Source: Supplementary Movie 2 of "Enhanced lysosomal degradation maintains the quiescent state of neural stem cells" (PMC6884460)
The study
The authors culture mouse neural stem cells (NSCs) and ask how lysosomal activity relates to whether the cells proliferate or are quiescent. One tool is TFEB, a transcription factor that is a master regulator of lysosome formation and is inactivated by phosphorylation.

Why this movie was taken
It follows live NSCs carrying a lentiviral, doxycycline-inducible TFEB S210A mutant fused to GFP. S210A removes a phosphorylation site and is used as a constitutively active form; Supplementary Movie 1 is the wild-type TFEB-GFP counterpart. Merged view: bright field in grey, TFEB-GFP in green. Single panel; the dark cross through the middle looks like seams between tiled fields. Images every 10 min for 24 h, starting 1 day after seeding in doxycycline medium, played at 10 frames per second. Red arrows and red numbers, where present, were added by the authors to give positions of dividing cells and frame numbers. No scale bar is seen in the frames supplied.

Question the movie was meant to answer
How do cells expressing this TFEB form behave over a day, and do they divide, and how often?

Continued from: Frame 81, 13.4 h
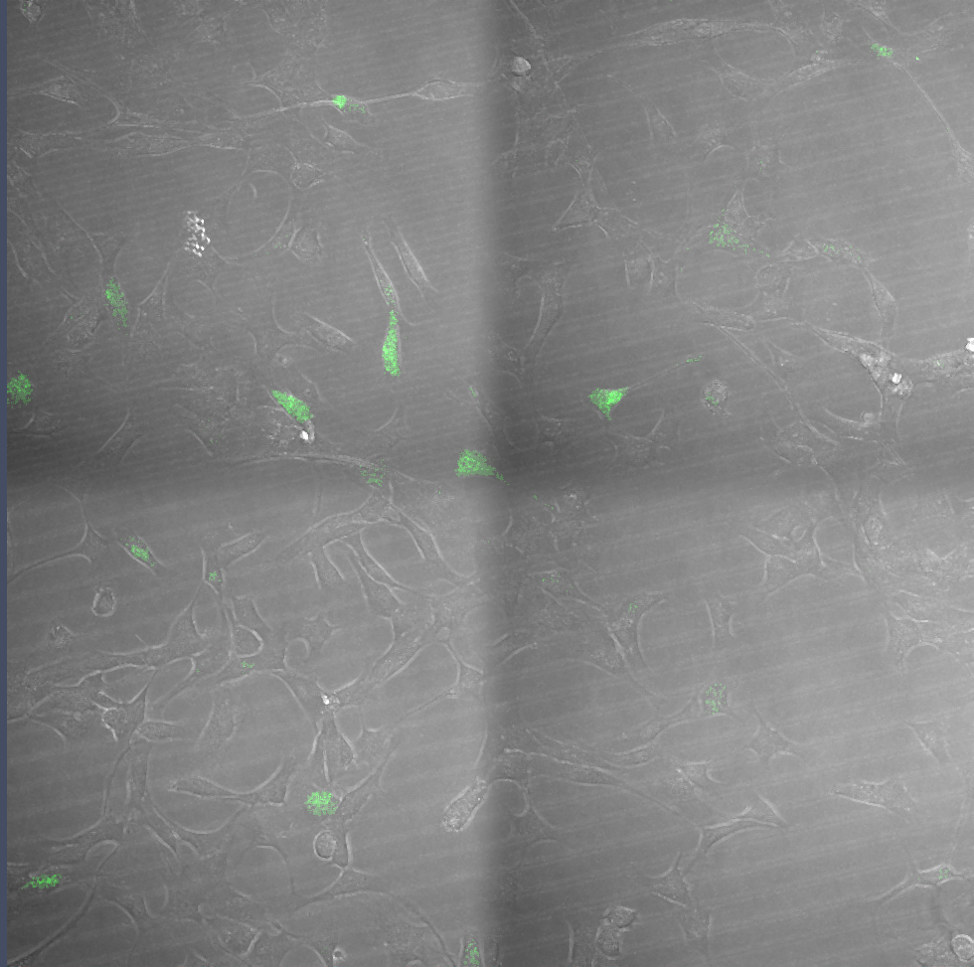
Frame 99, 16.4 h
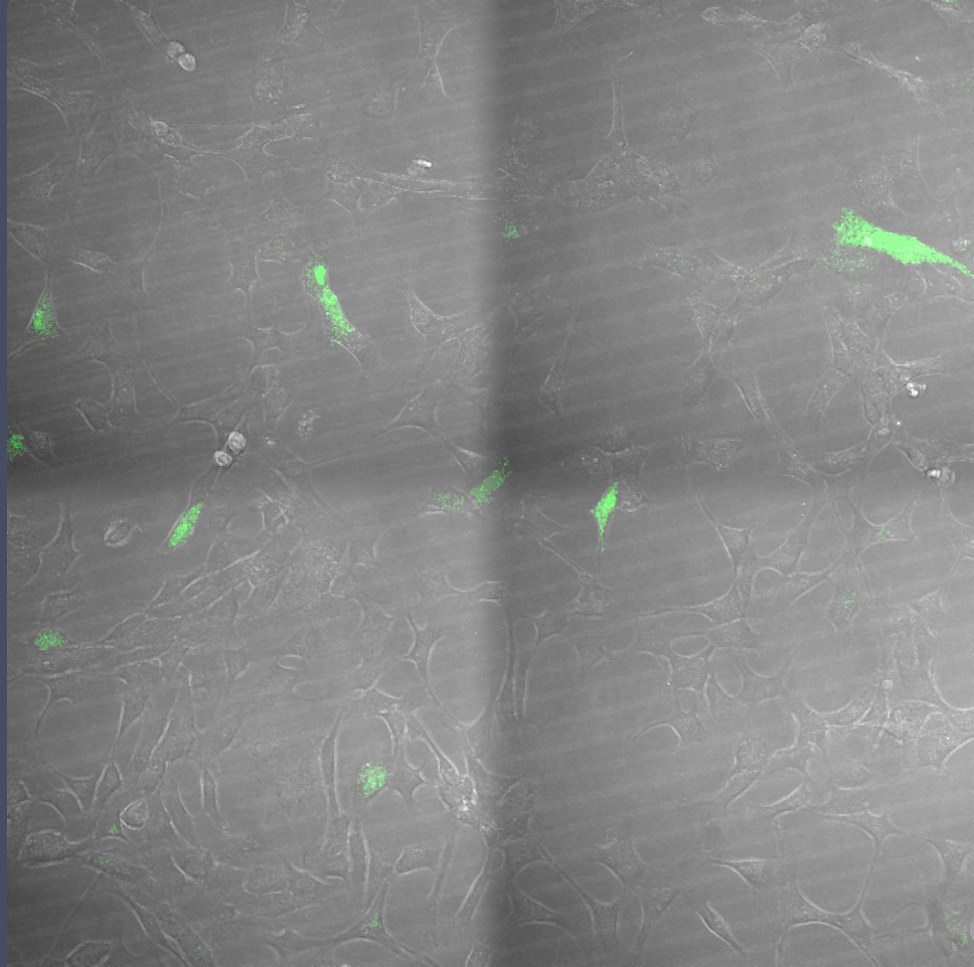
The TFEB S210A-GFP cells remain highly motile while division is again evident only among GFP-negative NSCs. The expresser near the middle shows the most extreme shape cycle yet: it sends out processes by 14.4 h, becomes a very long, thin spindle by 14.9 h, then pulls in and is compact with one tail by 15.9 h. This probably reflects opposing protrusions, then release of one adhesion and actomyosin contraction.

A smaller positive cell crawls toward a bright expresser and reaches it by 15.9 h. Their signals form one two-part strip at 16.4 h, but both cells existed beforehand, so this is contact rather than division. A very strong expresser enters the field by 15.4 h, well spread and migrating, so even this level is compatible with motility.

Paired, round GFP-negative cells appear at 14.9, 15.4 and 16.4 h in different places, resembling successive fresh divisions. One positive cell overlaps rounded material at 14.9 h but continues as a single spread cell. No positive cell clearly divides.

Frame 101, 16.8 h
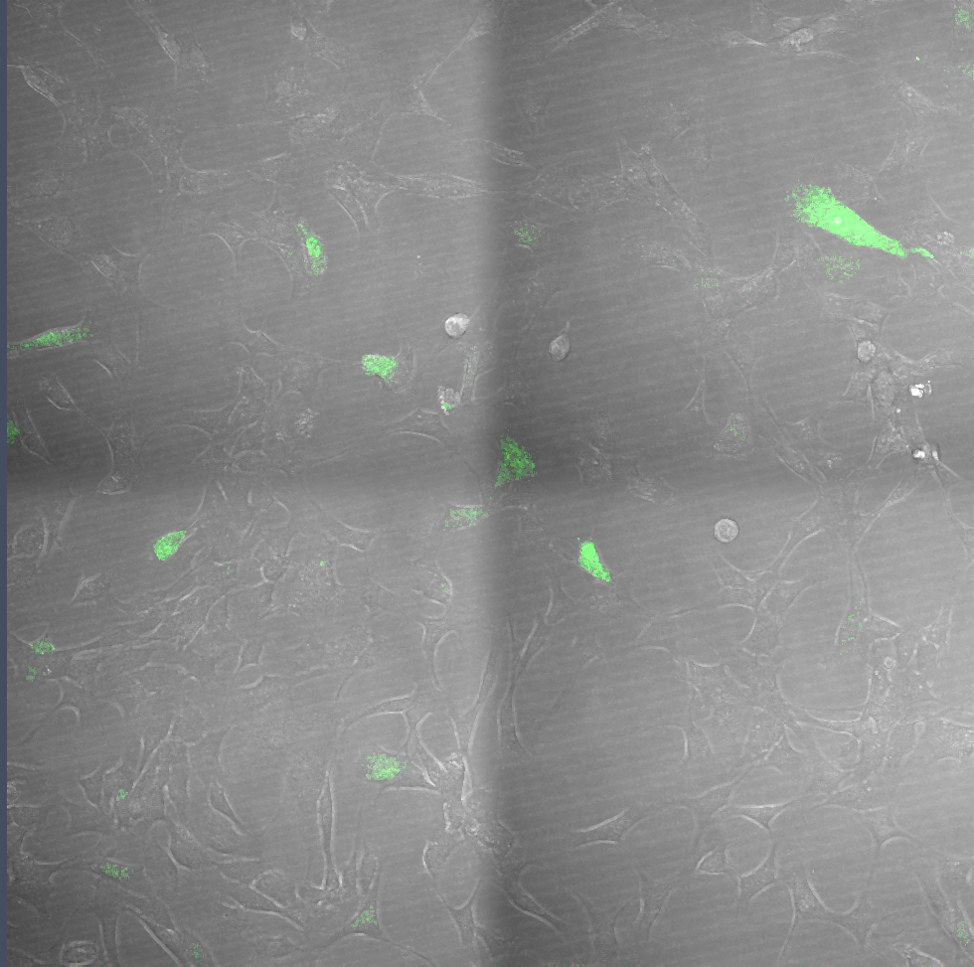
A GFP-negative NSC near the central TFEB S210A-GFP expresser appears to enter mitosis. It becomes teardrop-shaped with thin processes at 16.6 h, then a smooth sphere by 16.8 h. This speed fits adhesion disassembly, cortical actomyosin tension and rising osmotic pressure, which round many mitotic cells; a split would confirm it. Another negative cell is now pear-shaped with one remaining process, probably at an earlier step. Both conspicuous round pairs from 16.4 h have lost their rounded form by 16.8 h, supporting rapid re-spreading of daughters.

The two-part TFEB-GFP strip thins to a strand at 16.6 h and becomes two separate cells by 16.8 h. This mimics late cytokinesis, but the cells had met earlier and neither rounded, so contact followed by release is more likely. A weaker positive pair at the seam parts similarly. The central expresser contracts into a compact, irregular shape, then re-elongates along a new axis as one cell, as expected for repolarisation. No positive cell clearly divides.

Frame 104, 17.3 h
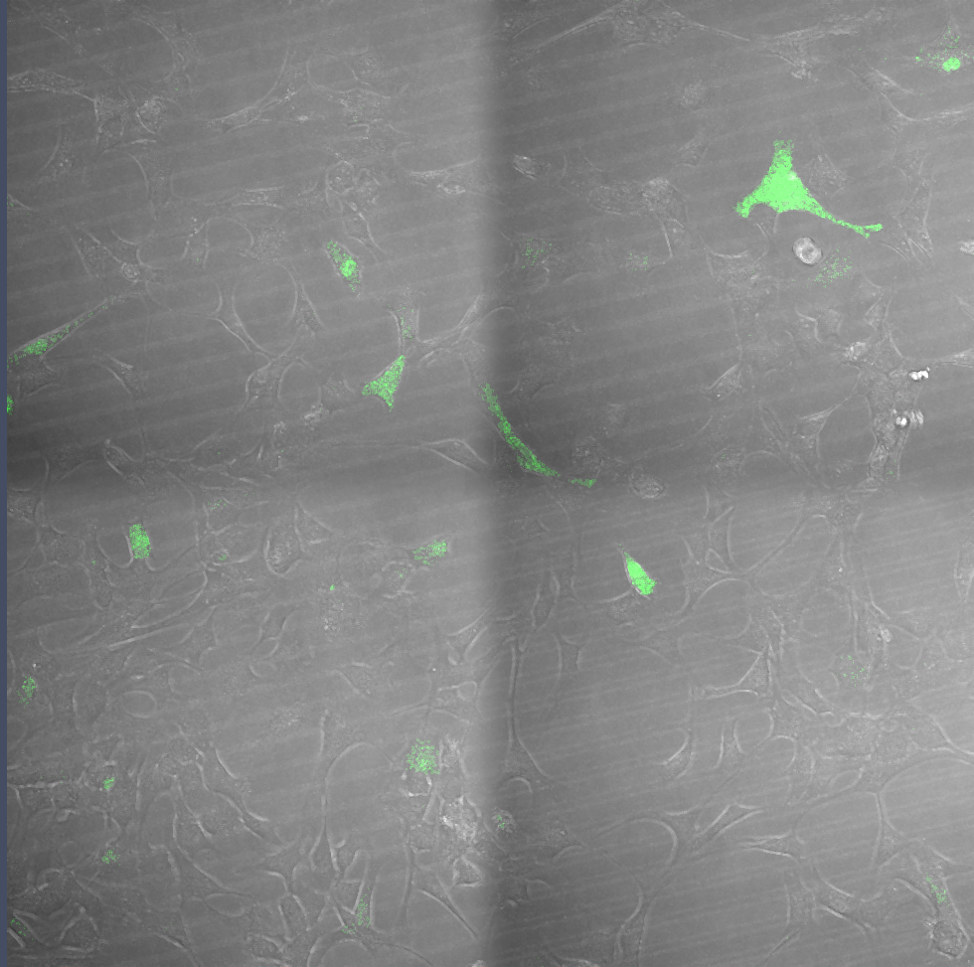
Two GFP-negative NSCs now appear to complete division, confirming the mitotic entry suspected at 16.8 h. The sphere near the central expresser becomes two touching lobes by 17.0 h and has lost its rounded form by 17.1 h. The pear-shaped cell, at an earlier step, is a sphere by 17.0 h, pinched in two by 17.1 h, and no longer rounded at 17.3 h. This order fits actomyosin-ring cytokinesis followed by rapid daughter re-attachment, although the flattened daughters are too faint to follow. Another negative cell rounds beside the brightest expresser by 17.1 h, probably entering mitosis.

The TFEB S210A-GFP cells instead keep remodelling: the brightest grows from a wedge into three processes, the seam cell stretches into a long curved spindle, and the central one reorients. Two positive cells, one newly entering the field, show compact patches within dimmer cytoplasm, fitting nuclear enrichment. None clearly divides, though few positive cells are available to compare.

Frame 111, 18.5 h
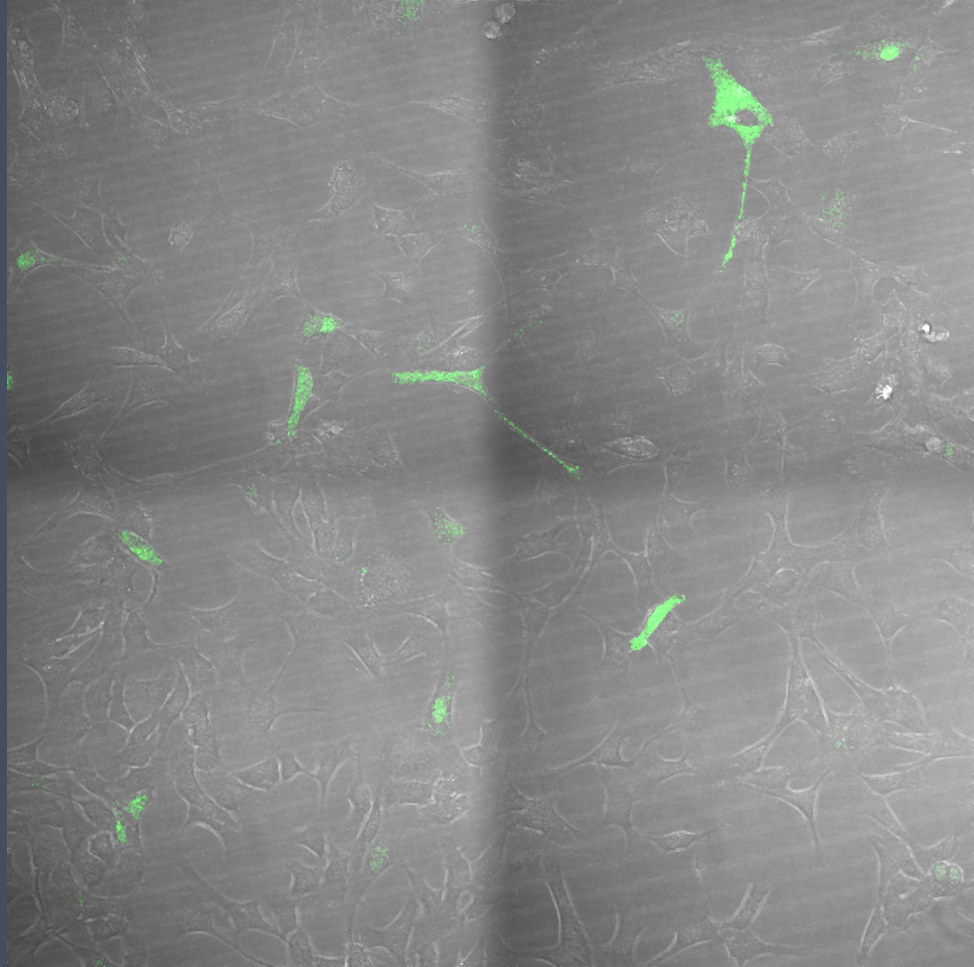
GFP-negative NSCs keep cycling. The sphere beside the brightest expresser splits at 17.5 h, confirming its mitosis. At least three more spheres, well separated in the field, become touching pairs by the next images: two between 17.6 and 17.8 h, and one beside the brightest expresser's tail between 18.1 and 18.3 h. All lose their rounded form soon after, as daughters re-attach.

A weakly TFEB S210A-GFP-positive cell now divides, near the lower right corner. It carries a single faint patch while spread, becomes a compact oval by 18.1 h and bright and refractile at 18.3 h, and is two touching round lobes, both carrying faint signal, at 18.5 h. This rounding-then-splitting order is that of the negative divisions, so low expression does not always block mitosis; separated daughters would complete the case.

Strong expressers migrate without rounding or splitting. The seam cell moves its body into a broad new front while its former spindle thins into a beaded tail. The brightest withdraws one process and trails another; a signal-free hole appears near its fork by 18.1 h and persists, perhaps a gap enclosed by merging protrusions, or a large vacuole. The central expresser shortens, then elongates along another axis.

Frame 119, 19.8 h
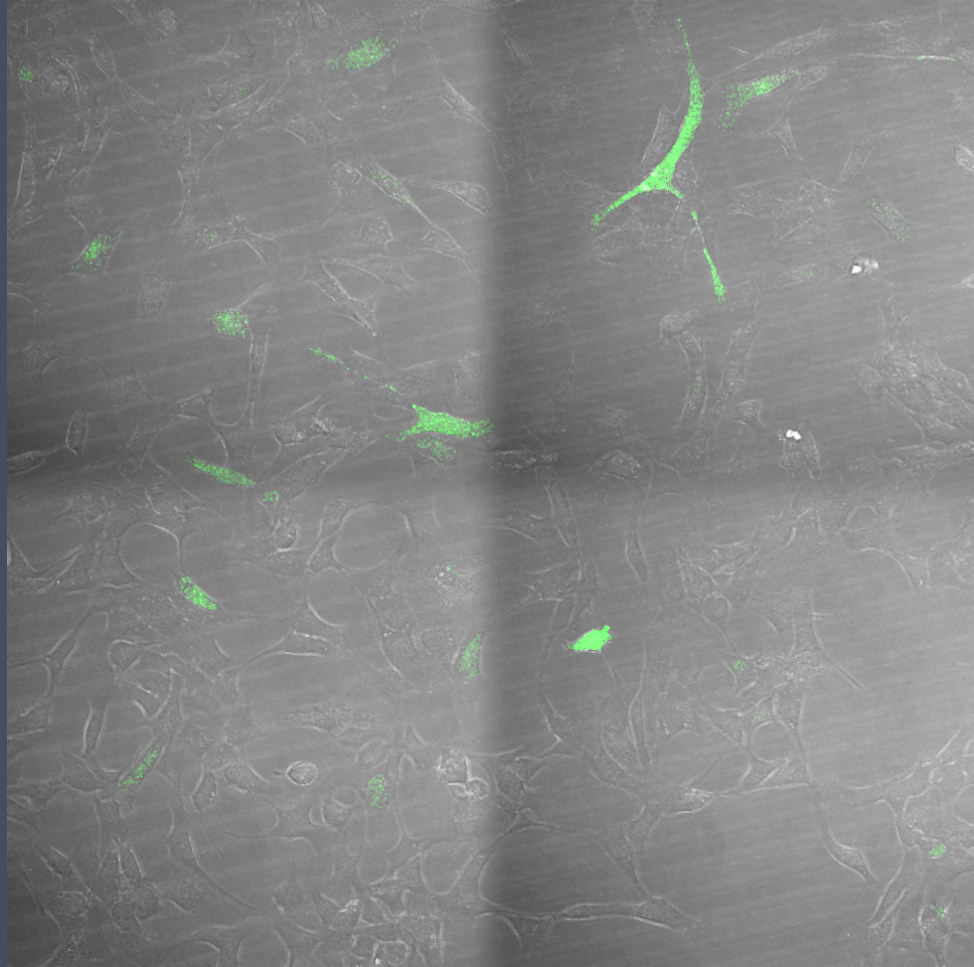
The division of the weakly TFEB S210A-GFP-positive NSC is complete: its two faint lobes stay together until about 19.3 h, separate into two weakly positive patches of similar strength by 19.5 h and are well apart by 19.8 h. Their summed signal stays close to that of the single patch just before, as expected when one cell shares its protein between two daughters. Low expression of the active form is therefore compatible with division.

Strong expressers still only reshape. The seam cell reverses polarity: it pulls in its long tail by 19.0 h, then shifts its bulk back toward the seam while its former broad front thins into a trailing process. The brightest expresser's hole opens to one side at 18.6 h and is gone by 19.0 h, favouring a gap between protrusions over a vacuole. That cell then extends a new process, and its old tail thins almost to breaking. The central expresser contracts and stays compact and angular, neither spherical nor split. The migrating cell near the top broadens as its TFEB-GFP patch becomes diffuse, another reversible concentration.

GFP-negative cells still round transiently, consistent with continued cycling.

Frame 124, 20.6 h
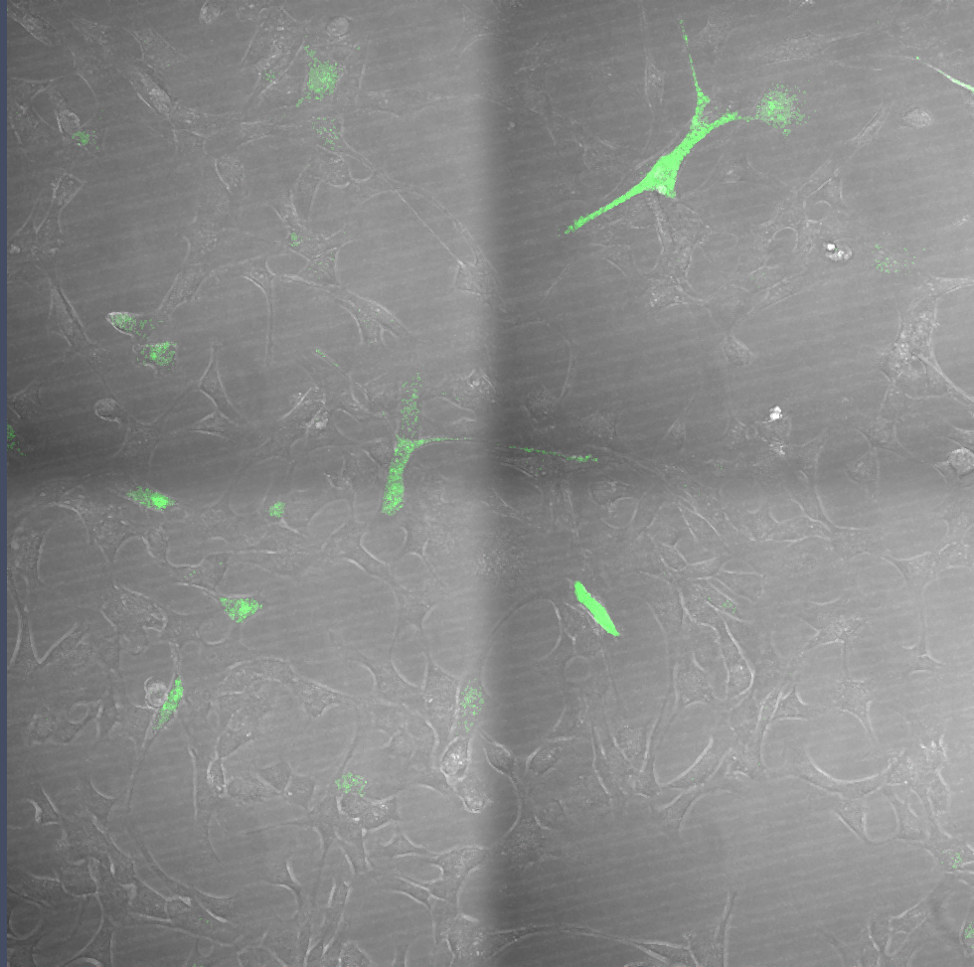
The TFEB S210A-GFP cells spend this interval repolarising and meeting neighbours, and none clearly rounds or splits. The seam cell sends a new front downward from 20.0 h and moves its bulk into it, leaving a long process across the seam while its old beaded tail fades to a remnant. A dim extension above it by 20.6 h is probably the weakly positive neighbour crossing it, though a protrusion is possible. The brightest expresser's nearly severed tail shortens and disappears by 20.6 h, more likely retracted than shed because its tip moves toward the cell, as a new branch reaches the migrating cell near the top, whose signal spreads around a rounded patch. The central expresser stays compact until 20.3 h, then becomes a spindle.

Two positive cells on the left now look like daughters, but they converged from separate positions. Another expresser concentrates its signal into a compact patch, fitting nuclear enrichment or contraction. The two weakly positive daughters remain separate, each with its own compact patch, so they have settled into interphase as independent cells.

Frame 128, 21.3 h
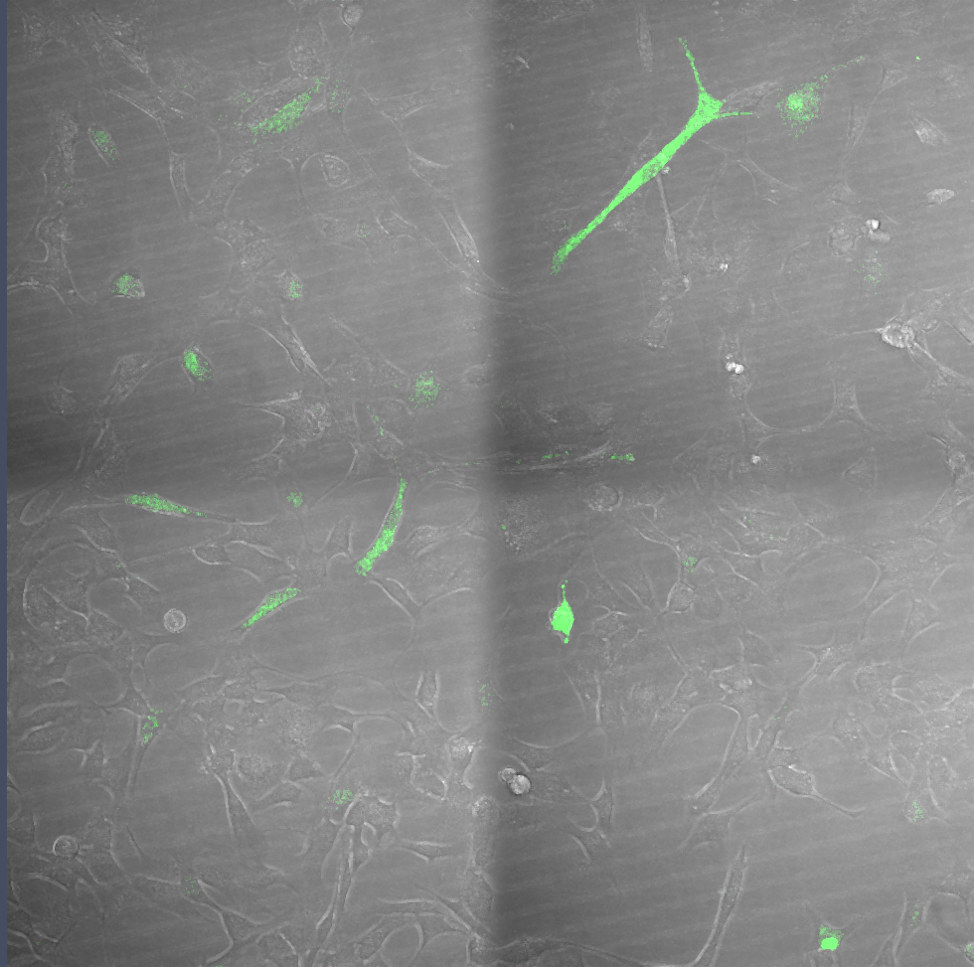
GFP-negative NSCs keep completing mitosis, while TFEB S210A-GFP cells go on remodelling without dividing. At least four well-separated negative spheres each become touching lobes: one at the right edge by 21.0 h, one in the lower-right region and one in the upper left by 21.1 h, and one beside the vertical seam by 21.3 h. The first three lose their rounded form within one image, fitting rapid daughter re-attachment. Another negative cell is newly spherical, probably entering mitosis.

The dim extension above the seam cell was indeed its weakly positive neighbour, which withdraws by 21.0 h and compacts. The seam cell advances as a spindle while its process thins to disconnected beads, probably a tail being stretched and retracted or partly shed. The brightest expresser loses its side bulge, shortens its branch and enlarges its fork. The central one contracts by 20.8 h, then keeps a compact body with a thin, beaded process.

The daughter-like pair on the left parts, supporting contact. One compact TFEB-GFP patch spreads through an elongating cell, so that concentration was reversible.

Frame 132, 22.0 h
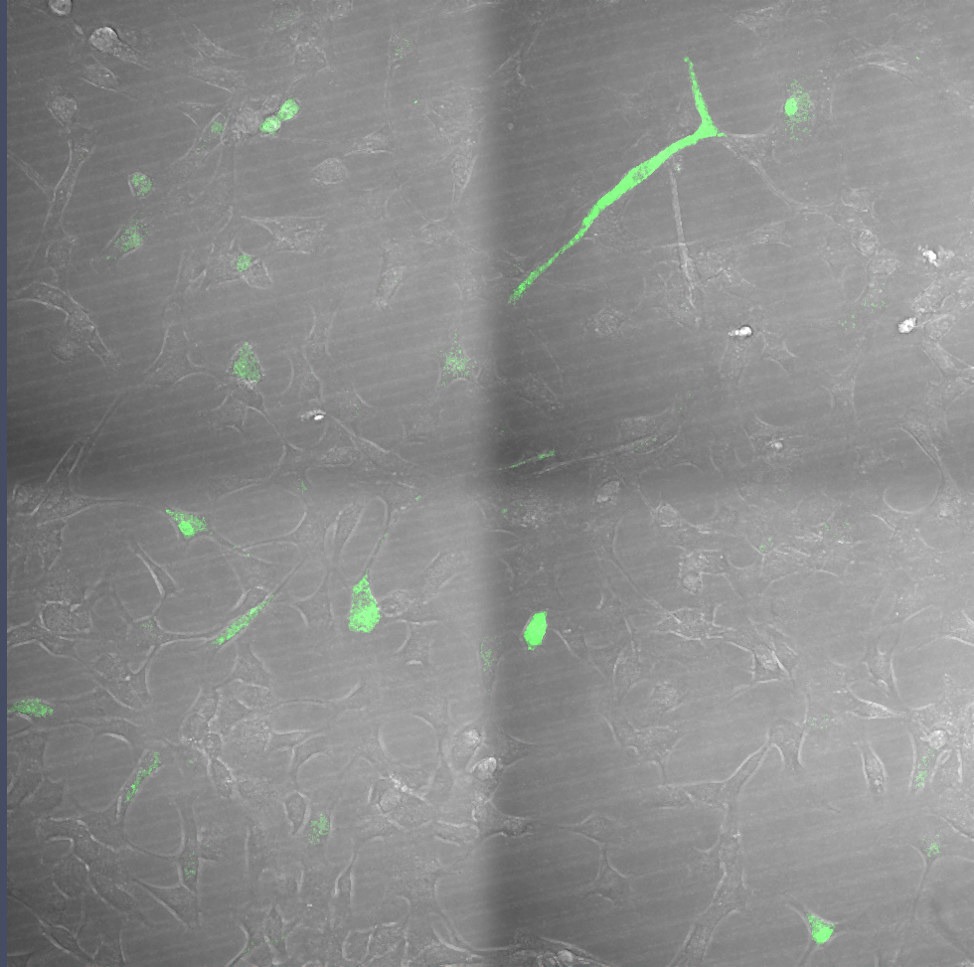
A TFEB S210A-GFP NSC now divides, the clearest positive division so far. The moderately bright, elongated cell in the upper left shortens by 21.7 h, becomes a smooth, lemon-shaped body by 21.8 h, and is two equal, touching round lobes at 22.0 h, both carrying TFEB-GFP. Rounding first, then splitting, distinguishes this from the earlier contacts. The active form at this level is therefore not an absolute block to mitosis, although re-spreading daughters remain to be seen. Their stronger signal probably reflects protein packed into thicker, rounded cells.

GFP-negative cells still divide faster than can be missed: two more spheres split, by 21.5 and 21.7 h, and flatten within an image.

The strongest expressers only reshape. The seam cell moves its bulk forward and retracts its tail, the central one absorbs its process into a compact oval, and the brightest lengthens while losing a branch. Two others regain compact patches within dimmer cytoplasm, fitting renewed nuclear enrichment.

